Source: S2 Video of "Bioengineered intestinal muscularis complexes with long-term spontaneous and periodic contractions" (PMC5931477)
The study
The authors isolate intestinal muscularis cells (IMC, the mixed cells of the smooth muscle layers of the small intestine, which can include smooth muscle cells, neurons, glia and interstitial cells of Cajal) from 3 to 7-day-old mice. They grow them in a new serum-free "muscularis medium" (with B27, N2, N-acetylcysteine, Noggin, R-spondin1 and Y27632, but no EGF) and test how the cells behave.

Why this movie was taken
It shows representative cultures in this medium. Two biologically independent samples play one after the other, both in real time. Sample 1 (00:00 to 00:30): day 19, cells from mice expressing GFP under an actin promoter, fluorescence; green marks the cells in general, not a cell type or calcium. Sample 2 (00:30 to 01:33): day 28, cells without GFP, phase contrast, grey. No external stimulus is applied. Magnification 40x, at room temperature (22 to 25°C). No scale bar or clock is seen in the two frames checked; the methods give a field of about 3.7 mm². The meaning of the small blue spots in sample 1 is not stated.

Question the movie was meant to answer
Do the cultured cells move or change shape without stimulation and, if so, where and with what timing?

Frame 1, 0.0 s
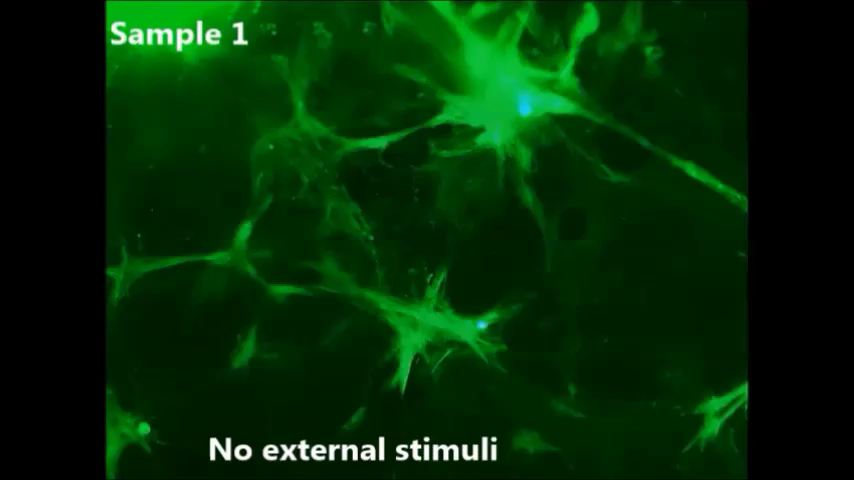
By day 19 the muscularis cells have organised into a network: thick, multicellular clusters send out tapering arms, and several cords bridge from one cluster to the next across sparsely populated ground. GFP driven by the actin promoter marks cells in general, so brightness mostly follows how much cell material is stacked up. It cannot tell muscle from neuron, glia or interstitial cell of Cajal (ICC), and it does not report calcium. The streaked, spindle-like texture of the cords would suit aligned smooth muscle cells or other elongated cells, but that is a guess.

In the intact gut, ICC generate slow-wave depolarisations that spread to coupled smooth muscle. Calcium entry then activates myosin through myosin light chain kinase, and the muscle shortens, while enteric neurons adjust the strength and pattern. The test here is whether cells removed from the gut wall still generate such activity with no stimulus, and whether separate clusters move together. Room temperature should slow any rhythm, and Y27632, if still present, would weaken contraction by inhibiting Rho kinase.

The long, straight cord leaving the largest cluster looks taut and probably carries tension, so it should reveal any pull. A single frame cannot show whether the network is resting or mid-contraction.

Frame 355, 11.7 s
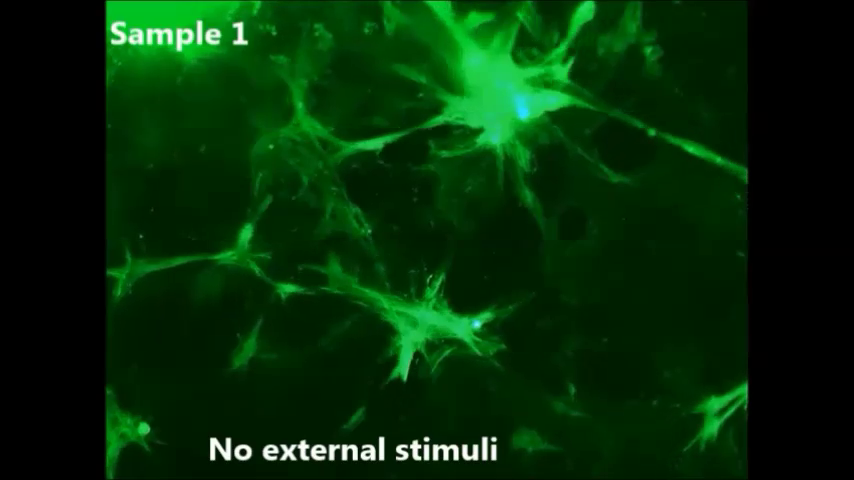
The network contracts and relaxes repeatedly without any stimulus, so at least some of its cells still generate active force outside the gut wall. The lower cluster beats steadily: its foot-like arm is drawn in around 1.0, 4.4, 7.6 and 10.9 s, about every 3.3 s, and is re-extending now. Each shortening takes roughly a quarter of a second and each recovery two to three times longer, which suits active shortening by smooth muscle myosin, probably, followed by elastic recoil. It is too fast and reversible for crawling. An isolated spindle cell and the cell-free ground barely move, which argues against stage drift.

The large cluster keeps its own faster time, about every 2.4 s. It pulls away from the long cord from 1.6, 4.0, 6.6, 8.9 and 11.3 s, while its opposite flank tends to move the other way, so that inward position is probably its shortened state. Groups at the lower edges of the field also beat.

The long cord swings sideways but follows the large cluster only in part, so a puller beyond the visible field probably moves it too. Different rates in connected clusters point to several pacemakers rather than one shared beat. ICC, muscle or neurons could supply them.

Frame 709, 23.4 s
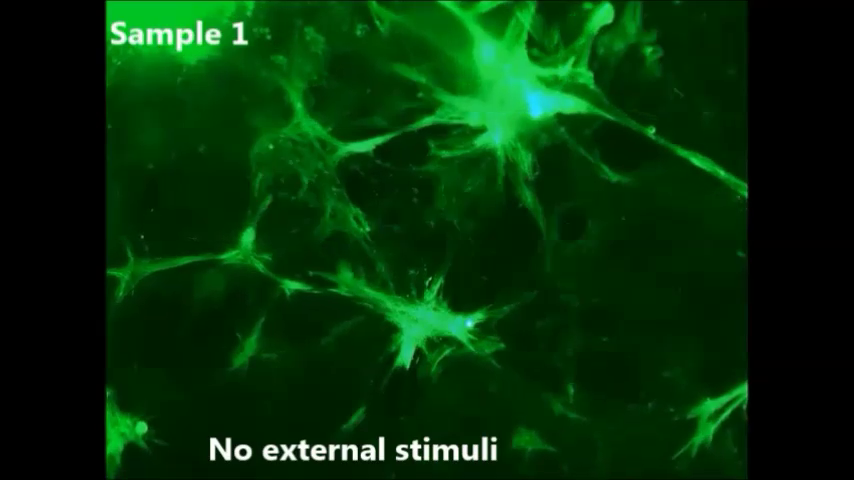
The network keeps contracting spontaneously, each cluster to its own regular beat, so their relative timing slides. The lower cluster's foot-like arm is short near 14.2, 17.5, 20.3 and 23.5 s and re-extends fully between, about every 3.2 s, returning to nearly the same reach each time. This points to elastic recoil against lasting attachments rather than migration or net remodelling.

The large cluster begins to shorten at 13.9, 16.4, 19.3 and 21.5 s. Its first three strokes fall within about half a second of the lower cluster's, but by 21.5 s it contracts while the lower arm is still relaxing. Two oscillators of different rate should drift through such coincidences even without a common trigger. The stroke at 19.3 s is weak and comes late, after 2.9 s instead of about 2.5 s, which could mean a brief influence from a neighbour or simply an unreliable beat.

The long cord swings furthest near 14.4, 17 and 22.5 s, when the large cluster is shortened, and much less at the weak beat, so the cluster contributes to its pull. Several local pacemakers, weakly coupled at most, explain this better than one trigger. Whether ICC, muscle or neurons set the pace remains open.

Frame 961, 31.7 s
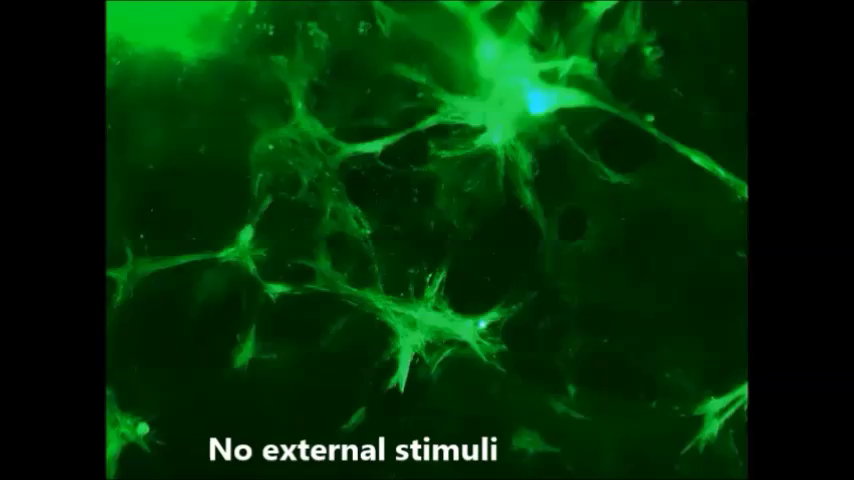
The muscularis clusters keep beating unprompted, and their rates stay distinct. The lower cluster is short near 23.5, 26.8 and 30.1 s, still about every 3.2 s (19 per minute). Its foot-like arm, its side arm and the junction toward its neighbour all draw inward together, so the pull comes from within that cluster and reaches the adjoining node.

The large cluster shortens from 23.9, 26.6 and 29.2 s, about every 2.6 s, and at 31.7 s is extended toward the long cord. A group at the lower-right edge beats near every 2.8 s. The small bead near the cord has slid along it since the start and at times lies clear of it, so it is probably loose and does not report tension. The fixed empty patch rules out drift.

The two clusters' strokes are about 1 s apart near 23 to 24 s but almost together at 26 and 29 s. That slow slippage suits oscillators with different natural rates and weak coupling, as along the mouse intestine, where pacemaker frequency steps between stretches that each share one rate (PMC4740389). Contractions in warm, isolated mouse intestine run near 37 per minute (PMC7817771), so these slower beats could be cooled ICC-driven activity. The cell source remains a guess.

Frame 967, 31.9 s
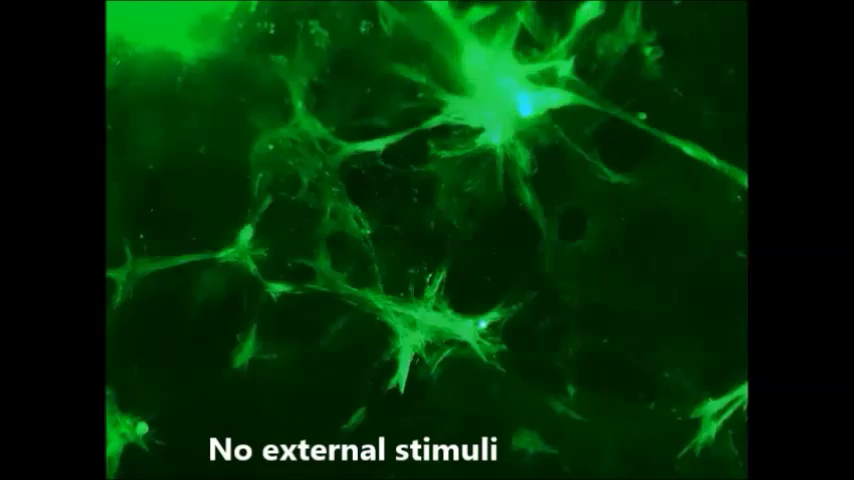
The large muscularis cluster pulls its cord side inward within about 0.2 s, while the lower cluster stays extended, so this stroke is local rather than network-wide. The cluster's upper arm tip travels furthest toward the body and the base of the cord less. The opposite flank begins to move the other way, toward the cord, so the cluster itself is shortening rather than being released from a pull beyond the field. The thin process beneath the cord and the empty patch stay put, so the substrate is not shifting.

This is the cluster's usual beat, about 2.6 s after the last one and just as quick: the earlier inward strokes of both clusters also took roughly a quarter of a second, with a slower return. Fast shortening followed by slower relaxation fits active contraction against elastic attachments. The stroke is brisk for smooth muscle at room temperature, so light loading of these small clusters, or a faster contractile cell, may contribute. Neither the force-generating cell nor its pacemaker is identified.

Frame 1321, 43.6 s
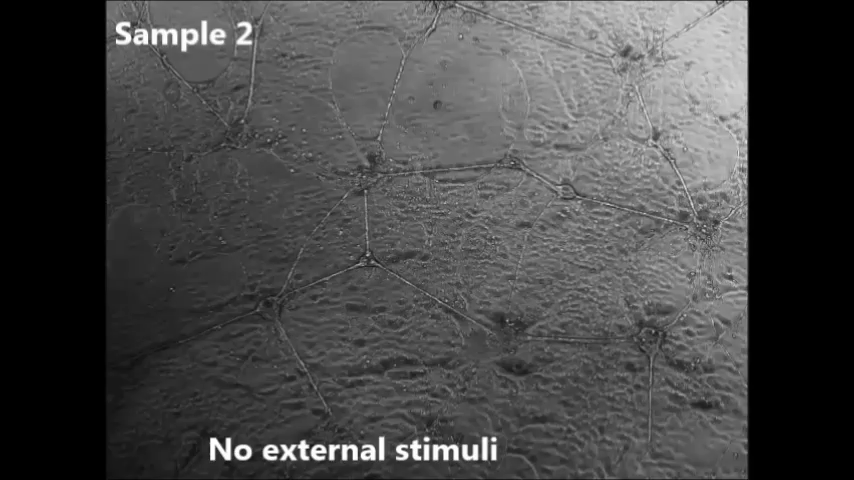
The second culture, from a different preparation and nine days older, also beats spontaneously, but in a different architecture. Compact nodes are joined by long, straight cords over a textured cell layer, resembling the ganglia and connecting strands of cultured enteric nervous system. Phase contrast shows shape, not identity, so neurons and glia in the nodes and muscle in the layer are guesses.

Contractions come near 34.4, 36.5, 38.9, 41.2 and 43.1 s, about every 2.2 s, but each recruits a different set of sites. Nearly the whole network moves at 34.4 s. At 36.5 s the paired upper nodes and the lower-right node are pulled toward the upper edge. At 38.9 and 41.2 s the lower-left node and Y-shaped junction approach the lower-middle node, and the cord between the junction and that node bows. At 43.1 s movement is smaller and includes the upper-right cord's joint, which is drawn toward the cluster below.

A cord that shortened actively should stay taut, so bowing suggests that contraction in the nodes or underlying layer brings its ends together. Cords straighten after each beat. A shared tempo with shifting territory suggests coupled pacemaking sites, with recruitment that varies from beat to beat. The pacemaker is not shown.

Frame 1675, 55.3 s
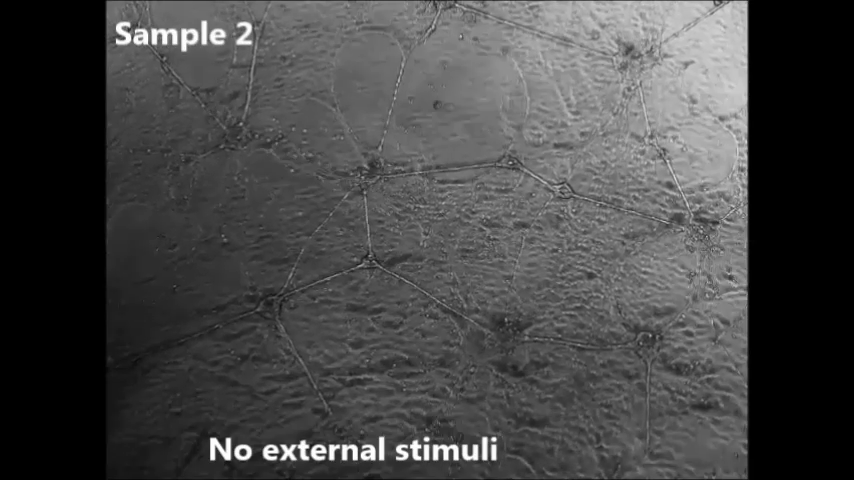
The older culture keeps its roughly 2 s beat while the strength and territory of each contraction change. At 45.8 s the lower-middle node is pulled toward the lower left. The cord from the Y-shaped junction bows, while the cord on its far side stays straight and tugs on the lower-right node. At 47.4 s that node has returned, and the paired upper nodes and the lower-right node shift toward the upper edge, as a grainy band forms in the layer between the paired nodes and the upper-right node. Movement then shrinks to about a third, yet small twitches of the upper-right cord's joint near 49.1 and 50.9 s keep the tempo, so the pacing continues even when little shortens. Stronger contraction returns at 53.3 s around the Y-junction and reaches the lower-middle and lower-left nodes about 1 s later.

Cords thus slacken when their ends approach and transmit pull when taut, supporting a passive, tether-like role. The band in the layer suggests that cells there, probably smooth muscle, generate force. The cell-poor patch stays fixed, so this is not drift. A steady tempo with varying output could mean that the pacemaker keeps running while muscle excitability or recruitment fluctuates. Neural modulation is possible but not shown.

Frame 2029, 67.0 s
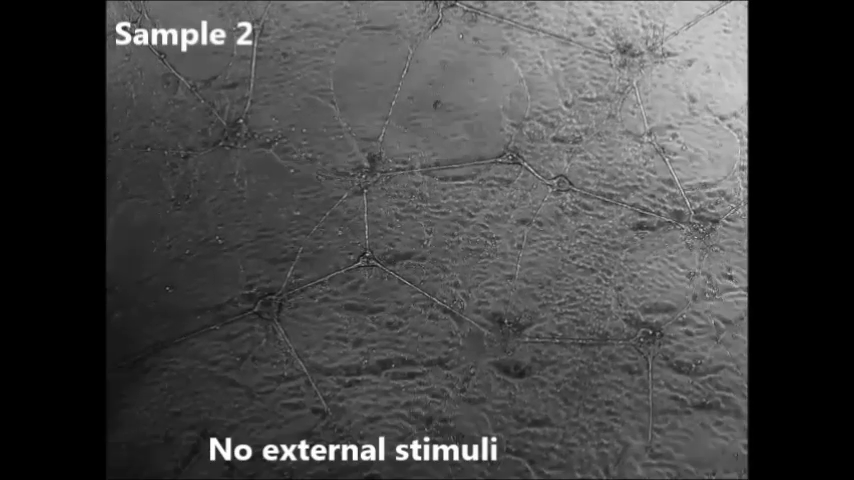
The older culture contracts strongly once, beats weakly for several seconds, and then contracts strongly again, without losing its underlying tempo. Near 56.3 s most nodes move together: the lower of the paired upper nodes dips, the right-hand and lower-right nodes shift, and the dip takes about 2 s to subside. Only small movements follow, near 59.5, 61.5 and 63.8 s, seen best at the upper-right cord's joint and the Y-junction and typically less than half as large as the strong beats. No clear beat is seen near 57.5 s, so one may have failed or been too weak to show.

At 66.1 s, again about 2.2 s after the last small beat, the paired upper nodes make the largest excursion in this culture so far, and by 67.0 s they are already returning. The layer between them and the upper-right node gathers into a grainy band, the cord joining the pair bends, and dark creases appear beside the right-hand node, as at 47.4 s. That recurring path, with connections intact, suggests the same contractile cells, probably smooth muscle in the layer, pulling against elastic attachments.

The strong beat falls in step with the weak ones, which favours one continuing pacemaker whose output waxes and wanes over separate bursts with silent gaps.

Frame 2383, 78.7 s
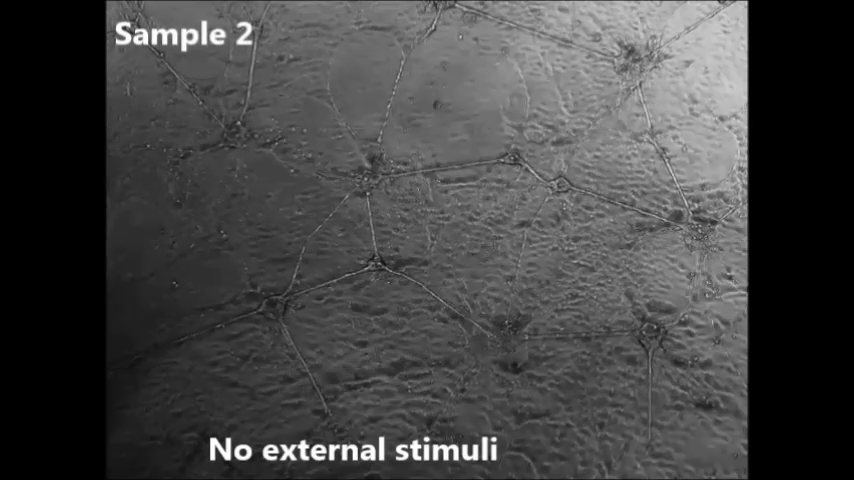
The older culture now beats widely and regularly, about every 2.2 s, and recruits most of its network each time. After a modest beat at 68.1 s, contractions near 70.0, 72.3, 74.5 and 76.7 s move the Y-junction, the lower-left, lower-right and paired nodes and the upper-right node almost together, and the next is under way at 78.7 s. From 72.3 s the Y-junction swings toward the lower-middle node by about a tenth of the length of the cord between them. The cord bows, then straightens in the gap before each following beat. The lower-middle node tends to move about half a second later, so activation or force probably spreads across the layer.

Relaxation is nearly complete at most sites. The lower-right node is an exception: between beats it stays slightly displaced toward the upper edge, a little further after each one. Its cells may retain some tone, perhaps because calcium or myosin attachment does not fall fully in 2 s at room temperature, though a passive pull from neighbours would look similar.

Near-synchrony here, after scattered local beats earlier, suggests coupled sites that have fallen into step. Gap junctions between muscle cells or ICC could couple them, as could mechanical pull. The pacemaker remains unidentified.

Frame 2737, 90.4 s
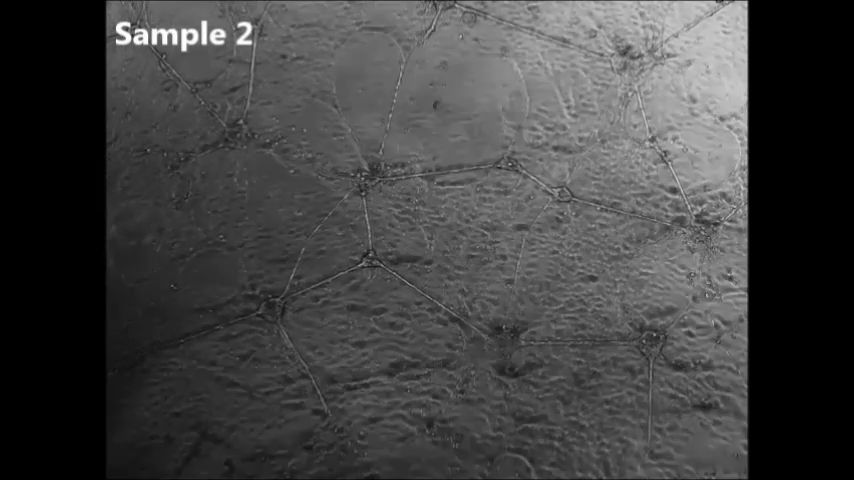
The older culture keeps beating about every 2.3 s, and its wide contractions shrink and become more local before a short quiet spell. Beats peak near 79, 81.5, 83.8 and 86.4 s, with a weak one near 88.5 s. The Y-junction moves less with time, about half as far at 86.4 s as at 79 s, while the lower-middle node moves most at 84.1 and 86.4 s, shifting toward the lower left as its cord bows. The centre of strongest shortening has therefore changed without a change in tempo. The pattern at 86.4 s resembles the contraction at 45.8 s, so the same cells can probably act locally or as part of a wider beat.

The lower-right node, which had stayed partly displaced between beats, returns close to its resting place by about 84.8 s. This slow release on top of the faster beats suggests a small loss of tone there, perhaps as calcium falls, although reduced pull from neighbours would also explain it.

From about 89 to 90.4 s most nodes lie near rest with their connections intact, which points to reversible strain rather than remodelling. Fluctuating recruitment around a steady pacemaker fits this fading. The movie cannot separate ICC, muscle and neuronal drive.

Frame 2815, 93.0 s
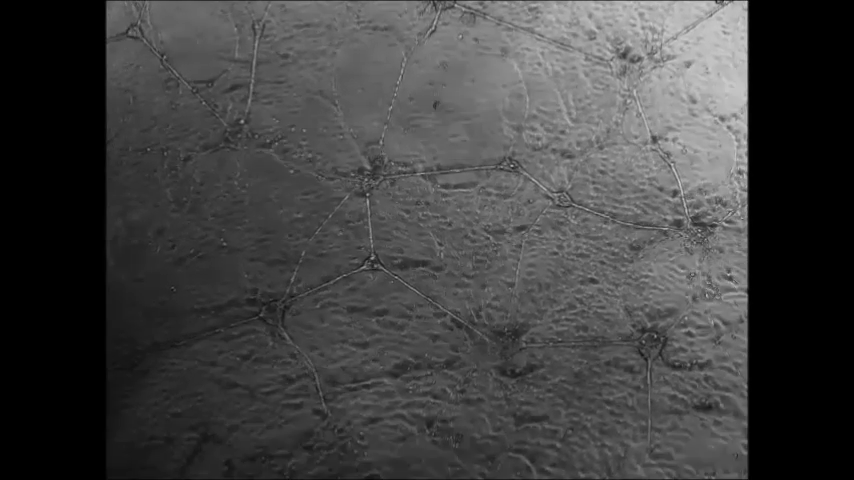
The older culture contracts strongly once more in these last seconds and is starting another beat as the movie ends. From rest at 90.4 s, the lower of the paired upper nodes is drawn toward its partner, and the short cord between them buckles into an S by 91.3 s. The layer between the pair and the upper-right node gathers at the same time. The short cord starts recovering at 91.7 s and is straight by 92.1 s, while the longer cord to the right-hand node stays nearly straight. At 93.0 s the pattern differs: that longer cord and the upper-right cord bow, but the short cord stays straight. The cord below the lower-left node bows both times, so some sites take part in both contractions while others alternate.

The two beats are about 2 s apart, which continues the tempo of the preceding minute. Tempo is thus more constant than territory, as expected if one pacing rhythm reaches contractile sites that respond unequally from beat to beat. Buckling again suggests passive cords deformed by contractile cells, probably smooth muscle in the layer. Spontaneous, rhythmic, reversible and locally patterned contraction is clear; the cell that paces it is not.

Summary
Intestinal muscularis cells in culture formed connected networks and contracted rhythmically without any stimulus. Shortening cells, probably smooth muscle powered by calcium-activated myosin, pulled against lasting attachments, and elastic recoil restored shape.

In the day 19 GFP culture (0 to about 32 s), each cluster kept its own beat. The lower cluster shortened ten times, every 3.2 s (19 per minute), and the large cluster thirteen times, every 2.5 s (24 per minute), including one weak, late beat at 19.3 s. A group at the lower-right edge beat near every 2.8 s. Relative timing slid through coincidence and opposition. Strokes took about a quarter of a second and relaxation longer.

In the day 28 culture, compact nodes joined by cords beat about every 2.2 s (roughly 27 per minute). The strength and sites changed: wide at 34.4 s, local at 36.5 to 47.4 s, weak from 48.5 to 52.7 s and 58 to 65 s, strong in the paired nodes at 66.1 s, wide from 70 to 84 s, then fading before strong beats at 91 and 93 s. Most sites relaxed almost fully between beats; the lower-right node kept slight tone until about 84.8 s. Connections stayed intact, so this was reversible strain rather than remodelling.

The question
Yes: cells in both cultures move and change shape without external stimulation. The movie answers this clearly, because clusters and nodes shift and return while cell-poor patches stay put. In the authors' movie of cells in serum medium (S6), no comparable beating appears.

It answers "where" well: in separate clusters (sample 1), and at several sites around and probably beneath the nodes (sample 2), sometimes jointly and sometimes locally.

It answers timing well: beats recur regularly at 19 to 24 per minute in the two main clusters of sample 1 and near 27 in sample 2, where amplitude varies more than tempo. Warm, isolated mouse intestine contracts near 37 per minute (PMC7817771), so the room-temperature rates are plausible for slow-wave-driven activity.

The movie does not identify the contractile cell or the pacemaker. In the authors' other movies, beating largely stops with niflumic acid, a blocker of calcium-activated chloride channels (S10), continues with 10 µM tetrodotoxin and stops only at 400 µM (S14). This favours ICC-like pacing over neural drive, but each is one representative sample and neither drug is fully specific at high dose. With two cultures of different preparation, age and appearance, age effects cannot be judged.

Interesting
1. *Separate clocks in one network.* Linked clusters in sample 1 run at different steady rates and slip past each other, whereas sites in sample 2 share a tempo. Along the mouse intestine, weakly coupled pacemakers form stretches of equal frequency separated by steps (PMC4740389), and sample 1 may be a small version. Confidence is high for different rates, low for coupling. Image calcium in Kit- and smooth-muscle-restricted reporter cultures, then block gap junctions or cut single bridges.

2. *Steady tempo, changing territory.* In sample 2 beats continue through weak spells, and strong ones fall in step (66.1 s). A pacemaker may run on while muscle recruitment fluctuates. Confidence is moderate. Record slow waves and contraction together, with L-type calcium channel block to separate pacing from shortening.

3. *Cords as tethers.* Cords buckle when their ends approach (72.3, 91.3 s) and transmit pull when taut (45.8 s), so force probably comes from the nodes or the layer. Confidence is fairly high for buckling, low for cell identity. Cut single cords by laser and stain for neuronal, glial and smooth muscle markers. If they are nerve strands, muscle may be rhythmically straining its own innervation.

4. *Brisk shortening in cool conditions.* The quarter-second stroke recurs in both main clusters of sample 1, which is fast for smooth muscle, and Rho kinase inhibitor may still be present. Light loading or a faster contractile cell could explain it. Confidence is moderate for the speed. Measure at high frame rate at 22 and 37°C, with and without Y27632, and inhibit myosin light chain kinase.

